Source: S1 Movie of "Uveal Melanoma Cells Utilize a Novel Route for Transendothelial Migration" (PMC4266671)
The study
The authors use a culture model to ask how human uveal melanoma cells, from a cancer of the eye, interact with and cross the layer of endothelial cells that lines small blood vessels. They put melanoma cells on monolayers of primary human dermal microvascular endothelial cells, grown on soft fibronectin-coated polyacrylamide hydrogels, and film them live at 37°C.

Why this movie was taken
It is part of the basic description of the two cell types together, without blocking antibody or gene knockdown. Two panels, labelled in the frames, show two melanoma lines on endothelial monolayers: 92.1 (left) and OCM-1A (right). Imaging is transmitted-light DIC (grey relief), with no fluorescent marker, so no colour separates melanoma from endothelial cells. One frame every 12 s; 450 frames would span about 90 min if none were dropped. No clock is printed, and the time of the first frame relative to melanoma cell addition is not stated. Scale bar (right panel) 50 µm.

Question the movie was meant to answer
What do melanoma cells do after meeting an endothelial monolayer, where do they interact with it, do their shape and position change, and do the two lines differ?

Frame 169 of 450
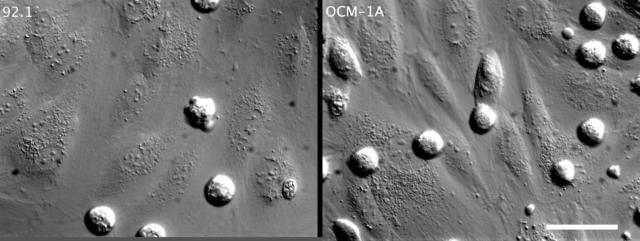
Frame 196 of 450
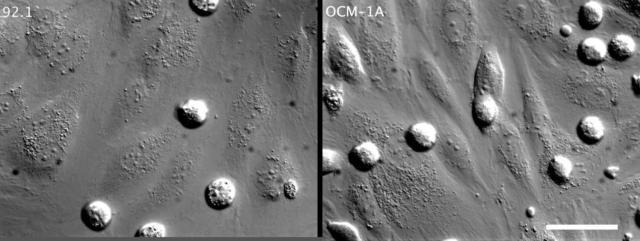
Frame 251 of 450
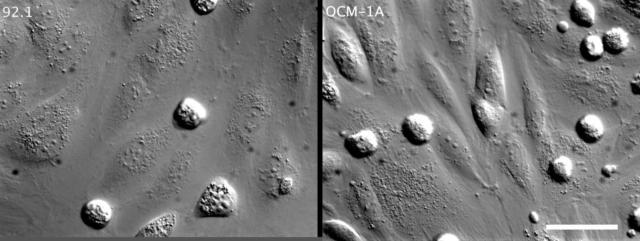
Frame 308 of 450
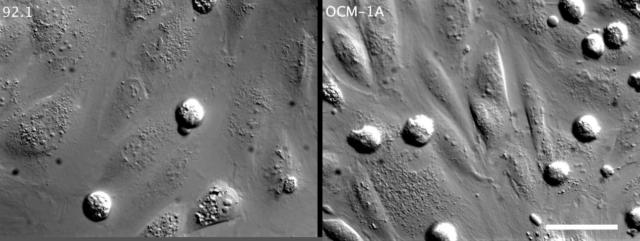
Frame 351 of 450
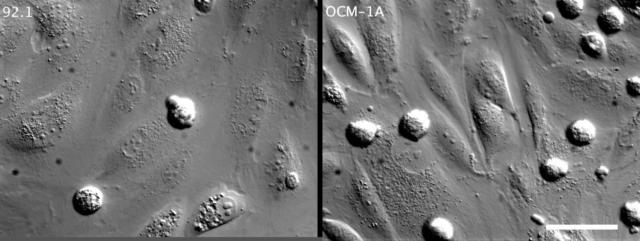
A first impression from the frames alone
An endothelial cell yields slowly, then recoils fast and permanently, in front of a flattening melanoma cell. Seen: the granular endothelial body backs away by roughly 15 µm over about 20 min while a smooth zone continuous with the melanoma cell widens. It then jumps about 11 µm within roughly 2 min, with frame 308-316 the sharpest part, and never returns. The body ends as a narrow, ragged granular strip with straight fibres. Known: junctions and focal adhesions under actomyosin tension recoil when they fail, and cancer cells can displace endothelial cells. Inference: the melanoma lamella loads or undermines the endothelial adhesion until it gives way, so entry would come from rupture of endothelial anchorage as much as from melanoma invasion. The strip left between the cells may be bare gel. Endothelial contraction elsewhere in the 92.1 panel weakens the causal claim.

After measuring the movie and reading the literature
Endothelial cell snaps back beside spreading melanoma cell
In one movie, one blood-vessel lining cell beside a flattening melanoma cell slid away and then snapped back within about two minutes, but the same cell was already sliding the same way and had pulled in one end before any melanoma cell arrived, so the movie does not show that the melanoma cell caused it.

What cannot be shown comes first: cause. This is 1 snap in 1 endothelial cell in 1 movie. There are no adhesion, membrane or force markers and no endothelium-only movie, and 0 of 2 other movies repeat it.

The event itself is real. A slender endothelial cell lies below a touching pair of OCM-1A melanoma cells. As the lower melanoma cell flattens, the endothelial body slides 10-11 µm over frames 196-300, about 0.5 µm/min. Between frames 305 and 316 its melanoma-facing tip jumps 7.7 µm, its middle nearly 6 and its far end about 3 µm, peaking at 3.7 µm/min at the tip. A bead on the layer and both neighbours tracked stay still. The graded movement looks like a tense cell shortening after one end is let go; that is inference. The body does not return; the tip track drifts back about 3 µm.

The movie holds a partial control, because melanoma cells enter this panel around frame 88. Before that the same body had already slid 5-7 µm the same way in 17 minutes, and from frame 33 its upper tail recoiled about 10 µm, peaking at 2.0 µm/min. So slow yielding and a tail recoil need no melanoma cell. The control also cuts the other way: the earlier recoil did not carry the body, which peaked at 0.7-1.3 µm/min then and at 2.8 in the later snap, and the slow drift was somewhat faster after arrival. A melanoma trigger for the final release stays possible. Strong pre-arrival motion was found in 1 of 2 panels.

The smooth zone is ambiguous. After the snap the boundary on the melanoma side stays nearly fixed, and a faint arc shaped like the old endothelial cap persists. It may be thin endothelial margin, melanoma lamella or gel; DIC cannot separate them. In S2 the endothelial opening enlarges in small steps and is occupied by melanoma protrusions.

The paper reports the opening and its enlargement, and Fig. 1 shows this cell pair, but the text describes neither the recoil nor the earlier movement. Figs 4-7 were not viewed. The nearest paper, PMC4183660, already reports endothelial displacement and detachment by incorporating cancer cells; spontaneous endothelial gaps are also known. What is left is the time course of one cell.

Verdict: a genuine single event, most likely endothelial retraction in a cell already letting go, with a melanoma trigger unproven.

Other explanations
A. The melanoma cell loads, undermines or cuts the last anchorage and triggers the final release (first reader), about 30%; untested. For: contact at the right end, a body snap seen only after arrival, faster motion after arrival, and published displacement and detachment of endothelial cells by incorporating cancer cells. Against: slow motion and a tail recoil precede arrival; no repeat in 2 of 2 other movies; n = 1.
B. Granular cytoplasm contracts while the thin endothelial margin stays across the smooth zone; compatible with either reading, about 40%. For: the persistent arc shaped like the endothelial cap. Against: it could be a melanoma margin or an imprint on the gel. If true it meets one of the first reader's own refutation criteria. DIC cannot decide.
C. Bare gel is exposed. Cannot tell. In S2 melanoma F-actin reaches the endothelial edge with no evident lasting bare gap, an analogy from 1 cell.
D. Drift, dropped frames or focus: under 3%.
E. Endothelial cell death: about 5%; the body becomes narrow and ragged without rounding or blebbing by frame 400.

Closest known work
Nearest: PMC4183660 (opened). Breast, pancreatic and A375 melanoma cells incorporate into HUVEC monolayers; endothelial cells are physically displaced, VE-cadherin holes enlarge, and about 25% of endothelial cells detach following breast cancer cell incorporation. Same: displacement and loss of endothelial attachment beside a spreading cancer cell. Left as new here: the two-speed time course of 1 endothelial cell, and the fact that its retraction began before melanoma arrival; I read passages, not the whole paper, so kinetics elsewhere in it are not excluded.
PMC6497229 (opened): gaps open spontaneously in HUVEC monolayers without extravasating cells, with force-dependent junction breaking; fits the pre-arrival motion, but concerns gaps, not body recoil.
PMC10238207 (opened): tumour-cell push-pull forces and endothelial contractility in transmigration; not recoil of an endothelial cell.
PMC10605101 (opened): melanoma intercalation scored by displacement of endothelial LifeAct-GFP; no recoil in the passages read.
PMC12110144 (abstract only): spheroids push away mesothelial cells.

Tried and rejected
Unfiltered patch matching gave hundreds of false large displacements and was discarded. A version requiring forward-backward and neighbour agreement recovered the known snap (24 coherent hits, frames 300-310, 8.5 px per 2 min) and the pre-arrival tail recoil (42 hits, frames 26-46, 7.3 px); both were checked by eye.

Detections not used as evidence: a pre-arrival cluster near the lower tail (10 hits, frames 26-46, up to 8.6 px) was not confirmed by tracking, whose lower-tail path was non-monotonic and net only about 2 µm; a cluster on the same endothelial cell at window start 125 (12 hits, 5.4 px), after landing, was not separately checked and could be shading from the round cell or a real earlier step; smaller clusters in the OCM-1A panel were not checked one by one. In the 92.1 panel the largest cluster (26 hits, frames 310-325, up to 5.4 px, about 2 µm/min) matches the tracked tail-recoil speed, but by eye no clear snap was seen. The 92.1 panel before arrival gave only small clusters (up to 4.5 px), so the strong pre-arrival motion was found in 1 of 2 panels.

The detector on S2 and S3 found no coherent jump beside the intercalating cell readable as a recoil; the largest S2 cluster is at the lower-left blebbing cell, S3 hits are few and scattered (assigned partly by position). S2 scale (0.41 µm/px) was estimated by eye. S2 kymographs do show repeated small, fast steps of the endothelial edge, some reversing, so fast local edge motion beside a melanoma cell does occur there. The melanoma rim measure was too noisy to time the front against the snap.

